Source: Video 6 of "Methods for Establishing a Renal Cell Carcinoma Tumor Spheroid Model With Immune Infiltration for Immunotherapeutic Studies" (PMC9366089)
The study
The authors develop methods to make spheroids from human clear cell renal cell carcinoma cells, add immune cells to them, and use them to test immunotherapies.

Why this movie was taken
It is one of a set from a live spheroid killing assay, one video per condition. A spheroid made from 10,000 RCC7 cells, 2 days old, sits in a cell-repellent round-bottom well. Conditions were no PBMCs (human blood mononuclear cells), non-activated PBMCs, or IL-15-activated PBMCs (allogeneic, 100,000 per well, 10:1), each with no antibody, nivolumab or pembrolizumab (both anti-PD-1). The file has no caption; the many small cells around the spheroid suggest a well with PBMCs, but their activation and the antibody are unsure. Single panel: Incucyte brightfield (grey, 4x objective) with propidium iodide overlaid in red, a dye marking dead cells; red background was set to zero on spheroids without PBMCs. One image every 2 h; printed clock from 0 to 5 d 14 h. No scale bar.

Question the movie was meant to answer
Do the spheroid's shape and the red cell-death signal change over time in this condition, and if so when and where?

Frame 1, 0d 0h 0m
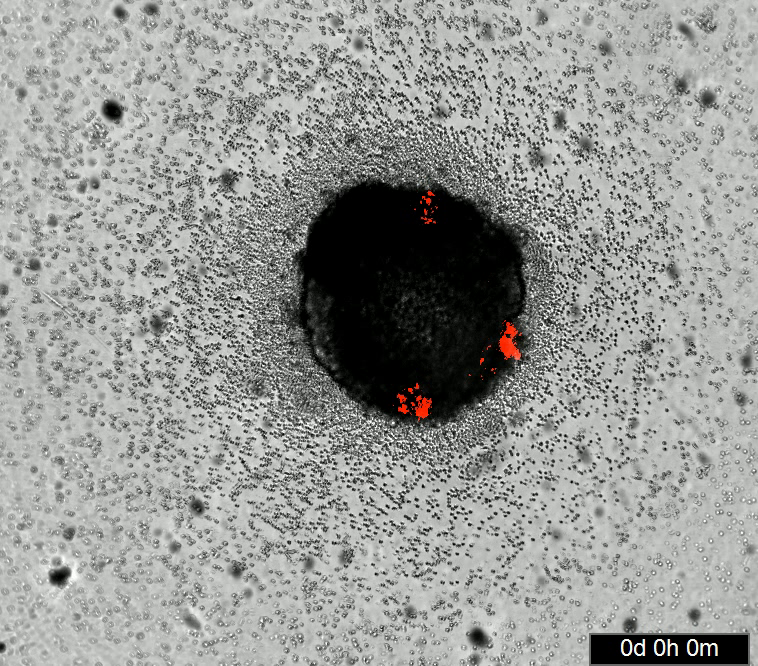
The RCC7 kidney cancer cells have spent two days adhering to one another, because the repellent well gives them nothing else to grip, and now form one compact body thick enough to block most transmitted light. Its margin is sharp and only slightly lobed, as expected of cells held together by firm cell–cell contacts. The many small, round, separate cells around it are most likely PBMCs, a mix of T cells, NK cells, B cells and monocytes. They are densest against the tumour and thin out with distance, which at time zero probably reflects settling down the curved well rather than attraction.

In other systems, NK cells and T cells kill by contact, releasing perforin and granzymes; IL-15 strengthens this, and anti-PD-1 can relieve inhibition of T cells. The assay asks whether such killing breaks up the spheroid here. Propidium iodide enters cells only after their membrane fails, so it reports late death and cannot by itself say which cell type died.

At the start, death is sparse: propidium iodide marks three patches near the spheroid's edge, about a thirtieth of its face. They may be damage from culture or handling. They could instead be the first kills, made between adding the PBMCs and taking the first image: among five sibling wells of this set, one other PBMC well already has such a patch, while another PBMC well and three without PBMCs have none (the display hides background in the last three). Dye and light penetrate the dense interior poorly, so deeper death could be missed.

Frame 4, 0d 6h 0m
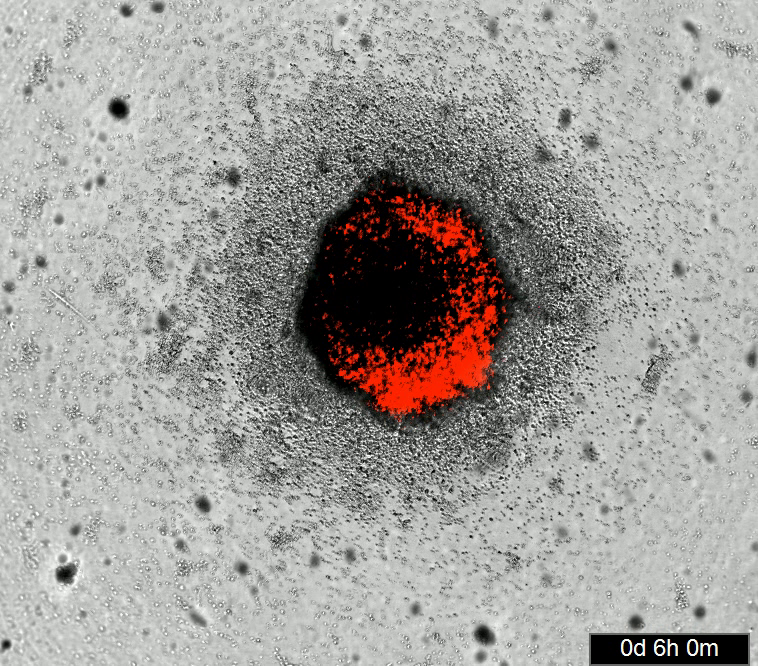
Cells in the tumour's outer layers are now dying in large numbers, and the rate is rising. The area marked by propidium iodide roughly doubles every 2 h: the original edge patches enlarge and scattered rim spots appear by 2 h, and by 6 h they merge into a broad crescent covering about a third of the visible face, while the centre stays largely unmarked. Meanwhile PBMCs gather into a wider, denser halo, emptying the outer field. Settling probably contributes, but small clusters forming away from the tumour suggest lymphocytes are also adhering to one another, as activated cells often do.

Contact killing from the surface would fit this pattern. In other spheroid assays, NK cells likewise bring dye uptake within a few hours, from the edges in one tumour line but from the middle in another [PMC12520373]. Onset within hours favours ready-armed effectors, perhaps IL-15-activated NK cells, over resting T cells that need days of priming, though slow dye entry into already dead cells could contribute. The halo is almost unmarked, which argues against general toxicity.

The spheroid turns by roughly 20° in the first 2 h and partly back by 4 h, so it is not anchored. Its margin roughens, its outline becomes more angular, and its projected area shrinks by nearly a tenth, perhaps as dying cells condense or the mass tilts. Cell adhesion still holds it together despite the deaths.

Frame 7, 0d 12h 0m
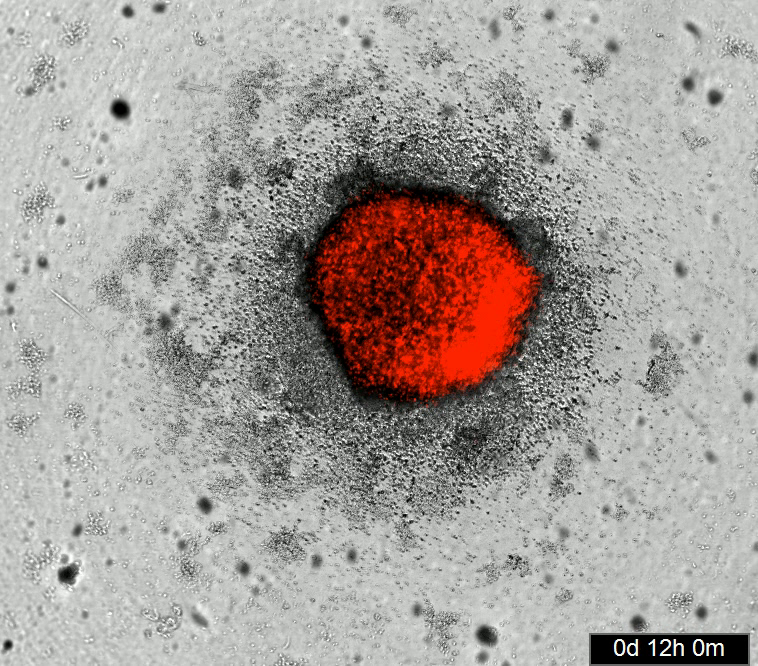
Death has now spread from one side across the whole visible tumour face. Propidium iodide advances toward the centre by 8 h, speckles nearly all of it by 10 h, and by 12 h leaves few unmarked gaps, with the original side still strongest. Because this is a projection, the central signal could come from tumour cells dying on the surface facing the objective, from lymphocytes killing deeper inside, or from dye slowly reaching older dead cells. It does not show that every cell is dead.

The PBMCs are reorganising too: the halo breaks into clumps and gaps, and dense aggregates now press against the tumour margin. A dark, unmarked rim outside the dead region is probably a layer of attached living PBMCs. Such contact strengthens the case for killing by activated effectors, but does not prove it. The strongest patch shifts around the margin as the outline changes, so the spheroid may be turning or being pulled. It remains one compact body of similar size, as membrane failure need not immediately dissolve junctions and matrix.

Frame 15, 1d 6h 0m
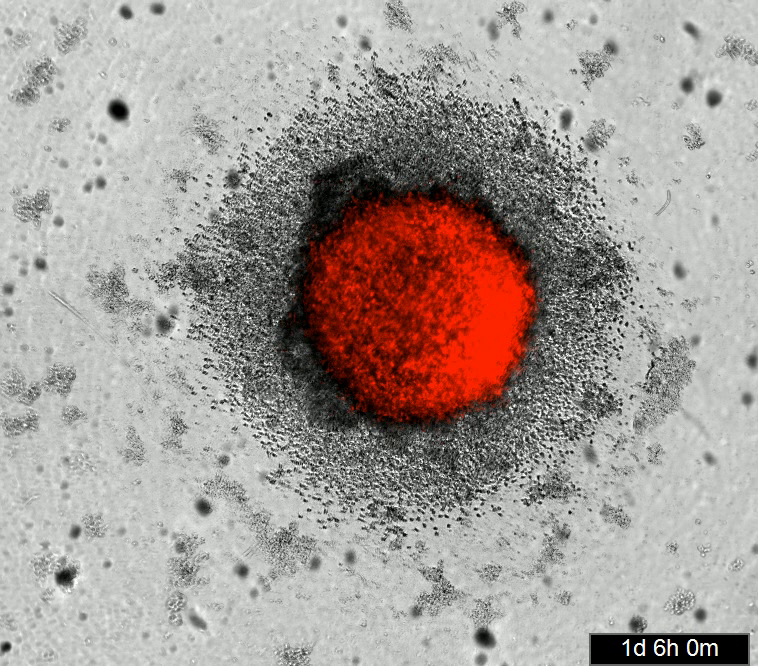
The tumour has passed from rapid spread of death to slower filling-in and the first slight spreading. Membrane-compromised cells already covered its visible face, and propidium iodide now closes most remaining gaps, most clearly after 22 h; by 1 d 6 h nearly all of the inner face is marked. The original side remains strongest but looks saturated, so further deaths there would be hidden. Dye reaching older dead cells could add to this rise.

The labelled outline also widens by nearly a fifth in area. Some of this is rim cells gaining label, so late deaths, slackening of dead tissue, or both could explain it. The dark unmarked rim thickens as well, most visibly where large PBMC clumps abut the margin opposite the strongest death by 1 d 4 h to 1 d 6 h.

Meanwhile PBMCs from loose outer patches join a denser, rounder halo with a clear outer edge by 1 d 4 h, and the dense zone itself reaches further out than at 12 h. Dense clumps change position between frames. Lymphocyte adhesion and crawling probably drive this, helped by the well's curvature. Most halo cells remain unmarked, so an effector pool probably survives.

The tumour's angular corners come and go before it rounds up, possibly as attached clusters pull and release. It stays one cohesive mass: killing has not become disintegration.

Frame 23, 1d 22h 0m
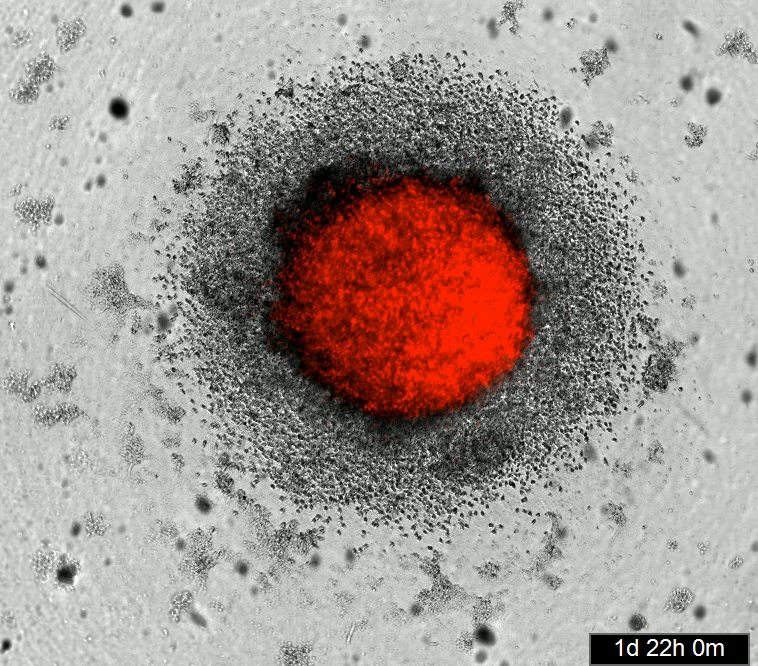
The propidium iodide-positive mass keeps broadening, now mainly away from the side where death has been strongest, whose edge barely moves. Marked cells gradually extend into the formerly dark rim and reach the attached clumps by 1 d 20 h to 1 d 22 h, widening the labelled area by a little over a tenth. Tumour cells there may be dying late, or dead tissue may be loosening and spreading as its junctions fail. Some of the new signal could instead come from dying PBMCs in the rim, which I earlier took to be mostly living. The ragged but continuous margin still argues against disintegration.

The PBMC halo continues to widen, by under a tenth in radius, and more separate cells lie along its outer edge. Those cells do not measurably enlarge, so outward crawling is the simplest reading; division is possible but not seen. Peripheral clusters are absorbed or regroup, and one loose sheet beside the halo starts to contract by 1 d 18 h and is a compact clump by 1 d 20 h. Most halo cells still exclude the dye, with only faint specks in a few clumps.

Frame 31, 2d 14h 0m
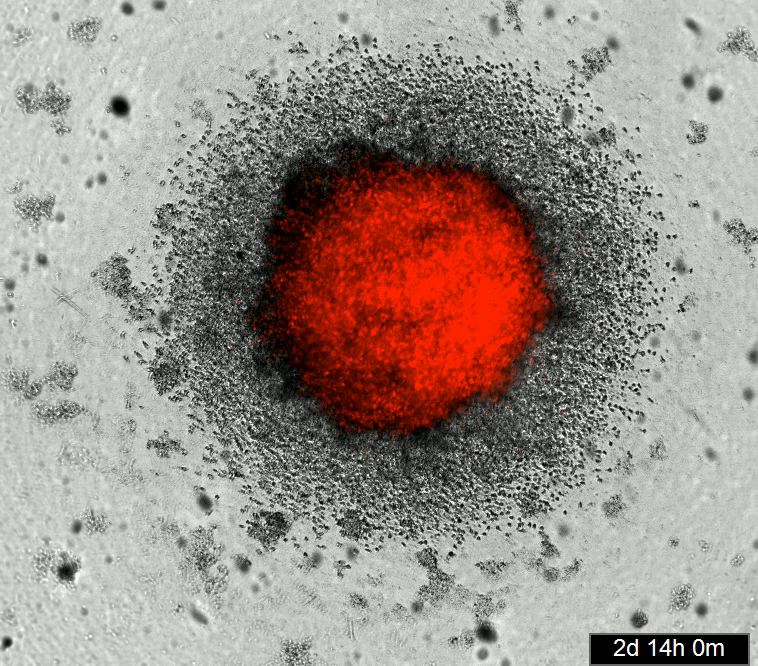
The dead tumour is slackening and spreading, but not yet breaking apart. Its propidium iodide-positive area broadens gradually on several sides, by roughly a fifth, and now reaches further into the dark rim. Its outline becomes lobed, with a dimmer bulge on the lower side by 2 d 12 h and a softer edge beside the brightest region. Failing junctions, swelling of dead cells and PBMCs wedging into the surface could all contribute, as could late deaths in the rim. The brightest zone extends inward, so dye-positive material is still accumulating there. The dimmer bulge may hold fewer dead cells, have lost stained DNA, or be shaded by attached PBMCs.

The PBMC halo keeps expanding and its outer edge loosens into single cells, which favours outward crawling, perhaps with division. Clumps remain dynamic: one inside the halo disperses early, a loose sheet below compacts by 2 d 4 h, and a side cluster merges into the halo by 2 d 12 h. Most halo cells still exclude dye, so effectors outlast much of their target.

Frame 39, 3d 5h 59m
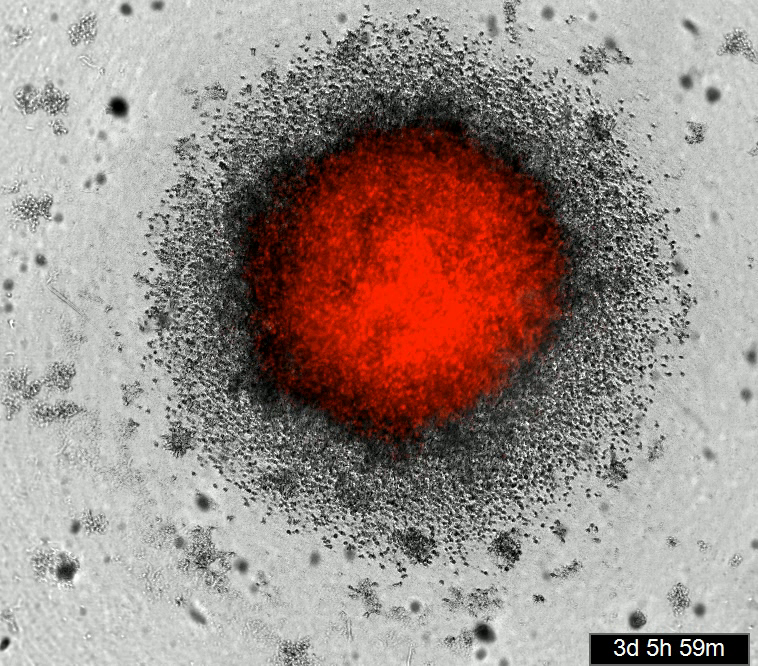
The dead tumour keeps spreading, and its propidium iodide signal is reorganising from one-sided to centred. The labelled area grows by roughly a fifth as its edge softens into a speckled fringe. Between about 2 d 20 h and 3 d 4 h the strongest signal, which had been creeping inward, leaves the margin where killing began and settles in the middle, while that margin dims. A slackening body that is flatter at its edges and thickest centrally would give this pattern. Nucleases or phagocytes may also be removing stained DNA from the earliest-killed cells, while dye reaches deeper dead cells; turning of the spheroid is another possibility. I earlier read the inward extension as accumulation, but the dimming margin suggests redistribution or loss contributes too.

PBMCs still surround the tumour and mostly exclude dye, with a few faint specks among them. Their halo widens modestly, and it takes in the side cluster by about 2 d 22 h and clumps below later, consistent with continued crawling and adhesion. The tumour remains one mass.

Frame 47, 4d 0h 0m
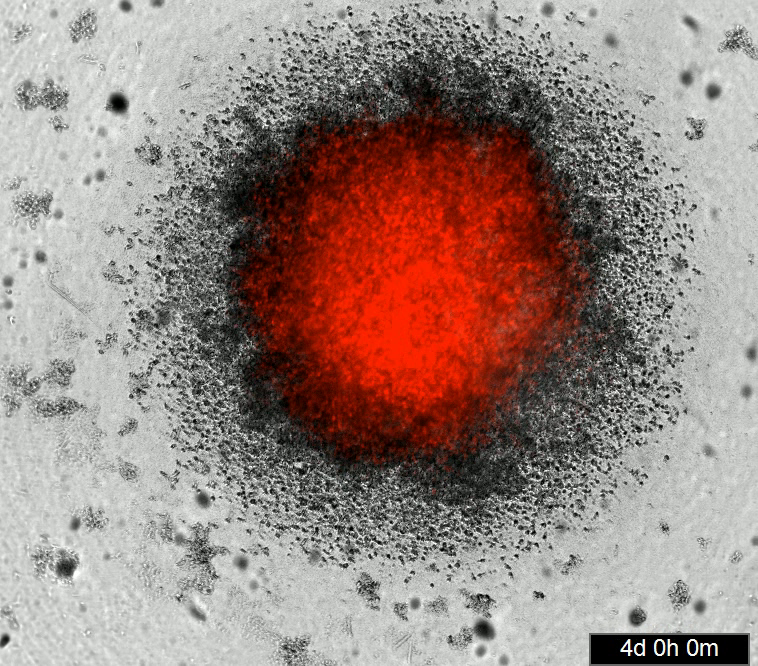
The dead tumour is still slackening, and its edge is now thinning as well as spreading. The propidium iodide-labelled area grows by about a fifth, almost entirely as a widening dim, ragged fringe; until about 3 d 20 h the brighter interior does not enlarge. From 3 d 14 h to 3 d 16 h, grey cell texture shows through the label on the flank where killing began, and this patch keeps growing. Tissue there probably blocks less light because dead cells are flattening, losing contents or being removed. The strongest signal stays central, which favours a thick middle with thin edges over turning of the spheroid.

PBMCs are regrouping close to the tumour. Corners pull out by 3 d 14 h and round off within hours, then dark clumps ring much of the margin, while several clumps in the outer halo disperse or merge. Lymphocyte adhesion and crawling probably drive this. Faint dye specks in the clumps beside the thinning flank, clearer from 3 d 18 h, could be dying PBMCs or shed tumour debris. Most halo cells still exclude dye, and the halo's outer reach changes little.

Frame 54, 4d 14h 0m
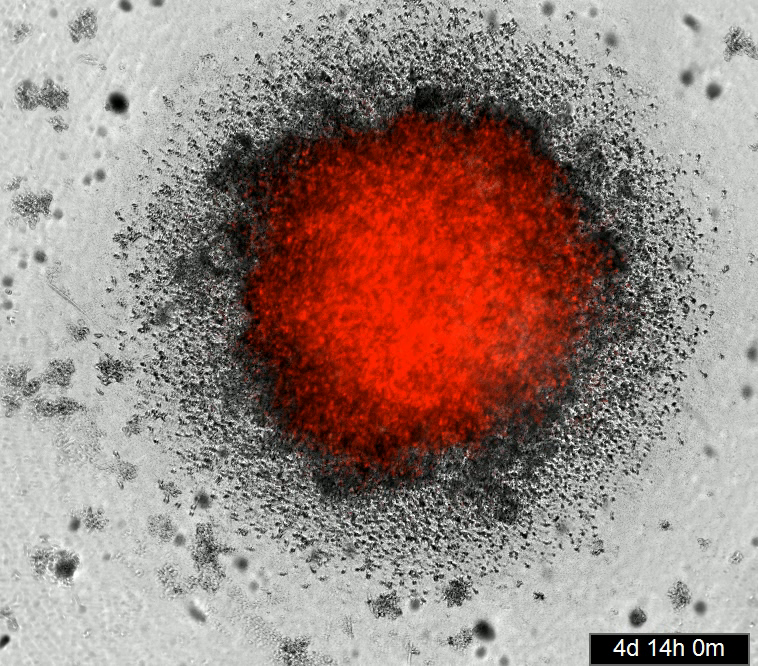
The dead tumour is still spreading while its strong inner signal broadens. The labelled area grows by a little over a tenth, mostly toward the flank where killing began and the side below it, and the strong propidium iodide signal widens from a central focus into a broader plateau, clearly by 4 d 8 h. Flattening of a slack mass, dye reaching deeper dead cells, or late deaths could each do this. On that flank the grey texture persists and the light-transmitting patch grows by about half, while its label changes little. The thinning there is therefore continuing, which favours flattening or loss of cell contents over refilling with dead material.

Living PBMCs probably keep remodelling the margin: dark clumps and corners form and dissolve within 2–4 h, leaving blunt projections on two opposite sides by 4 d 14 h. Below the halo, several loose clusters gather into two compact clumps by 4 d 12 h, consistent with lymphocyte crawling and adhesion. The halo edges outward slightly at its sides, and most of its cells still exclude dye. The tumour remains one mass.

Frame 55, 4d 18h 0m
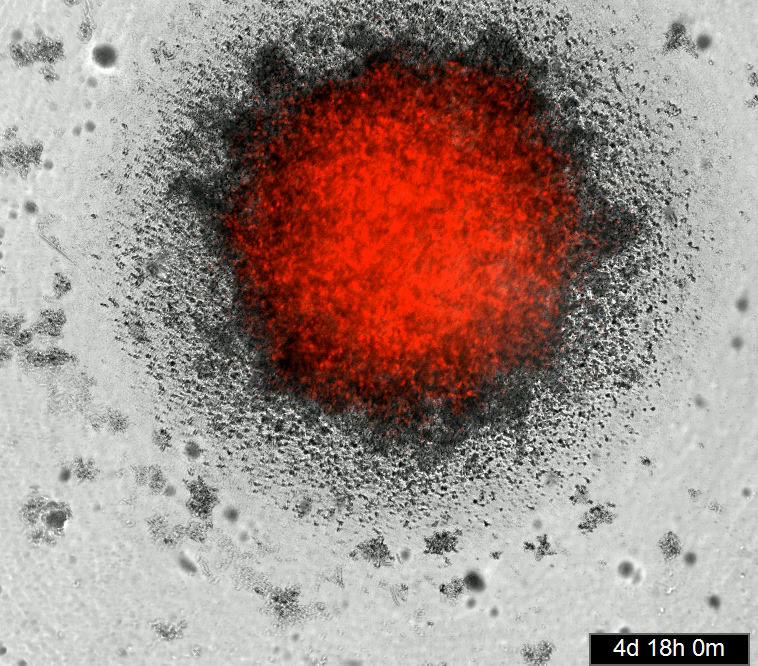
Cells at the tumour margin keep rearranging while the dead mass changes little. The dark, mostly unmarked rim, probably rich in attached PBMCs, draws into several blunt and pointed projections that give the tumour a star-like outline. This turnover is no faster than in the hours before, so it continues the earlier remodelling. One clump in the inner halo shrinks as the nearby rim forms a new point, so its cells may have joined the margin or scattered. Lymphocyte crawling and mutual adhesion could explain this; some projections may instead be loosened tumour tissue. Handling is a third possibility, because the whole field shifts during this 4 h gap and the same happens in all five sibling wells opened, so the plate was probably moved.

The propidium iodide-labelled area barely changes, and its broad central plateau persists, so there is no clear new wave of death. Just beyond the halo, small groups form two compact clumps. Most halo cells still exclude dye, so live PBMCs probably remain. The tumour's apparent displacement is that shift of the field, not migration, and it crops part of the halo.

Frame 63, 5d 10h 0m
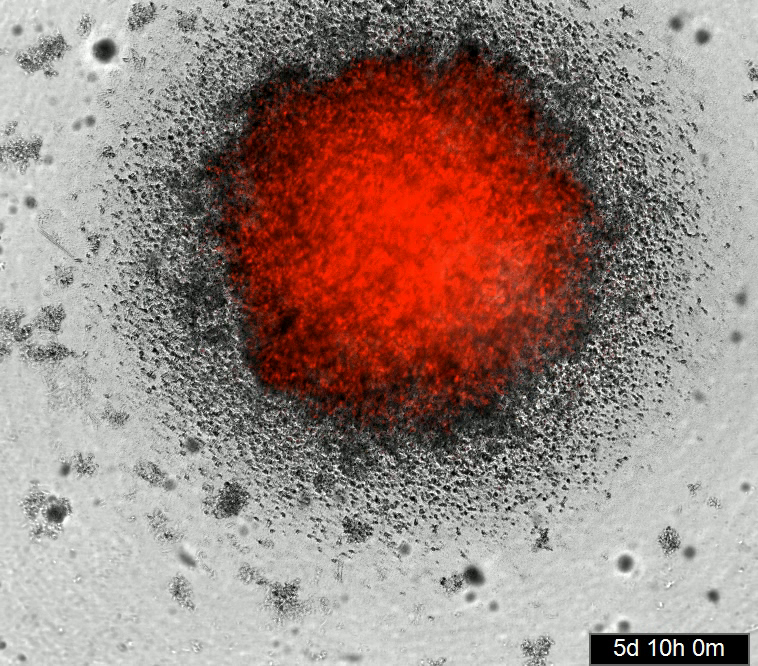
The immune cells keep regrouping around a dead tumour that is still slowly slackening. The star-like points were transient: one is gone within 2 h and another blunts, then new dark knobs form on one flank by 5 d 4 h to 5 d 8 h and flatten again. Such rapid turnover fits crawling, mutually adherent PBMCs better than loosened tumour tissue.

Outlying clusters also join or vanish near the halo. One moves inward by 5 d 2 h and disappears into it, and two below vanish between 5 d 4 h and 5 d 8 h. Over the same period the halo itself widens by a few per cent in radius, and one side of it becomes denser. Dispersal of clumps and outward crawling of single cells would explain the widening, alongside some migration of clusters toward the tumour or well centre.

The propidium iodide-labelled area grows by up to a tenth, and label now lies close to the margin where the dark rim has thinned. The central plateau persists without a new wave of death. Most halo cells still exclude dye, so after five days the killed spheroid remains one mass among largely membrane-intact PBMCs.

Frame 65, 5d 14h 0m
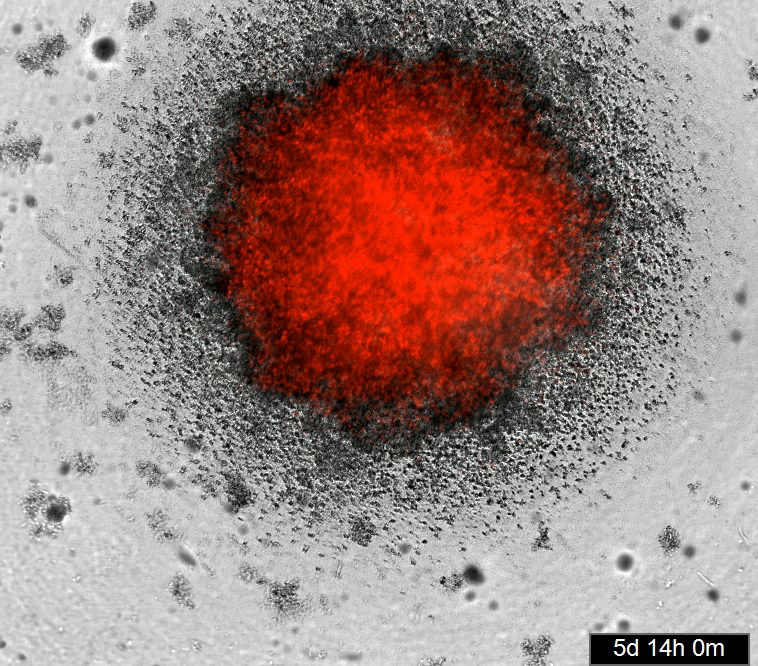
The dead tumour is still one cohesive mass at the end, while the cells at its edge keep moving. The left and right flanks bulge slightly outward, and propidium iodide-labelled tissue follows them, so slow slackening or pulling by attached PBMCs continues. A dark knob on the margin stands out at 5 d 12 h and has loosened by 5 d 14 h, and a compact clump at the halo edge becomes smaller and less distinct. Both fit live, crawling lymphocytes that adhere and separate within hours. The strong central signal persists, with no new wave of death, and most halo cells still exclude dye.

Overall, membrane failure spread across the visible tumour face within about 12 h, whereas the body loosened over days without disintegrating. Early, contact-dependent killing by pre-armed PBMCs remains the likeliest explanation. Three sibling spheroids without PBMCs gained almost no visible label in the same 5 d 14 h, and one with PBMCs gained only about a quarter as much, which argues against spontaneous death and against PBMC contact alone being enough. The wells are not labelled by condition, so any anti-PD-1 contribution stays unknown.

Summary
RCC7 cells begin as one compact, cohesive spheroid with a few propidium iodide-positive patches near its edge. The surrounding small cells, probably PBMCs, gather into a dense halo within hours. The area of membrane failure roughly doubles every 2 h at first, forms a one-sided crescent by 6 h and covers most of the visible tumour face by 12 h, then fills gaps until about 1 d 6 h. Contact killing by pre-armed lymphocytes, releasing perforin and granzymes, is a likely cause, but no contact or killing event is resolved.

Structural change is slower. The body shrinks by about a tenth in the first 8 h, then spreads: its labelled outline widens by nearly a fifth between 12 h and 1 d 6 h and a further 2.4-fold by 5 d 14 h, probably as junctions fail. Between 2 d 20 h and 3 d 4 h the strongest signal moves from the first-killed margin to the centre, and from about 3 d 14 h the first-killed flank lets more light through, as if thinning. Clumps and points at the margin keep forming and dissolving within hours, and most halo cells exclude dye. The tumour never breaks apart.

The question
Yes, both change. The death signal rises first: sparse edge patches at 0 h, a crescent at 6 h, near-complete coverage by 12 h and further filling by 1 d 6 h, strongest on the side that held the first patches. It becomes centred by 3 d 5 h 59 m. Shape changes later: the compact body spreads slightly by 1 d 6 h, turns lobed and ragged by 2 d 14 h, and is broad and irregular but continuous at 5 d 14 h. The movie answers when and where clearly in projection, but only partly for depth and cell identity.

Sibling wells narrow the cause. Three spheroids without small cells around them (Videos 1, 4 and 7) show only a few late specks and end about the same size or smaller; their background label was set to zero, so faint death could be hidden. One well with PBMCs (Video 5) has under a thirtieth of this well's labelled area at 12 h and about a quarter at the end. Another (Video 3) follows this well's course closely. Spontaneous death is therefore unlikely, and this well probably received IL-15-activated PBMCs while Video 5 probably received non-activated ones. The antibody and its effect cannot be judged, because the files are not labelled by condition.

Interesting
First, death spreads most strongly from the side holding a dead patch at 0 h, and the similar well (Video 3) does the same from its own patch. The patch may be the first kills, weakened tissue that attracts effectors, or a sign of uneven PBMC contact. Confidence is moderate for the pattern, low for the cause. Imaging before and just after PBMC addition, and laser-wounding one side first with no-PBMC controls, would test this.

Second, the labelled mass expands for days after its visible face has died, as in Video 3, whereas the no-PBMC spheroids stay similar or contract. Junction failure, PBMC infiltration, or late death of surviving rim cells could drive this. I am confident of the expansion, not its cause. In another system, NK cells mostly stayed at the spheroid periphery and only a small fraction entered [PMC4422268]. Differently labelled tumour cells and PBMCs, imaged in optical sections with E-cadherin or N-cadherin and matrix staining, would separate these.

Third, the halo widens almost throughout from 12 h and its clumps keep remodelling after the tumour face has died, while most cells exclude dye. This suggests live lymphocytes that crawl, adhere and perhaps divide, though they show no measurable enlargement. Confidence is moderate for survival, low for division. Dye-dilution tracking, CD3/CD56 labelling and blocking LFA-1 would test it; transferring the PBMCs to fresh spheroids would show whether they can still kill.

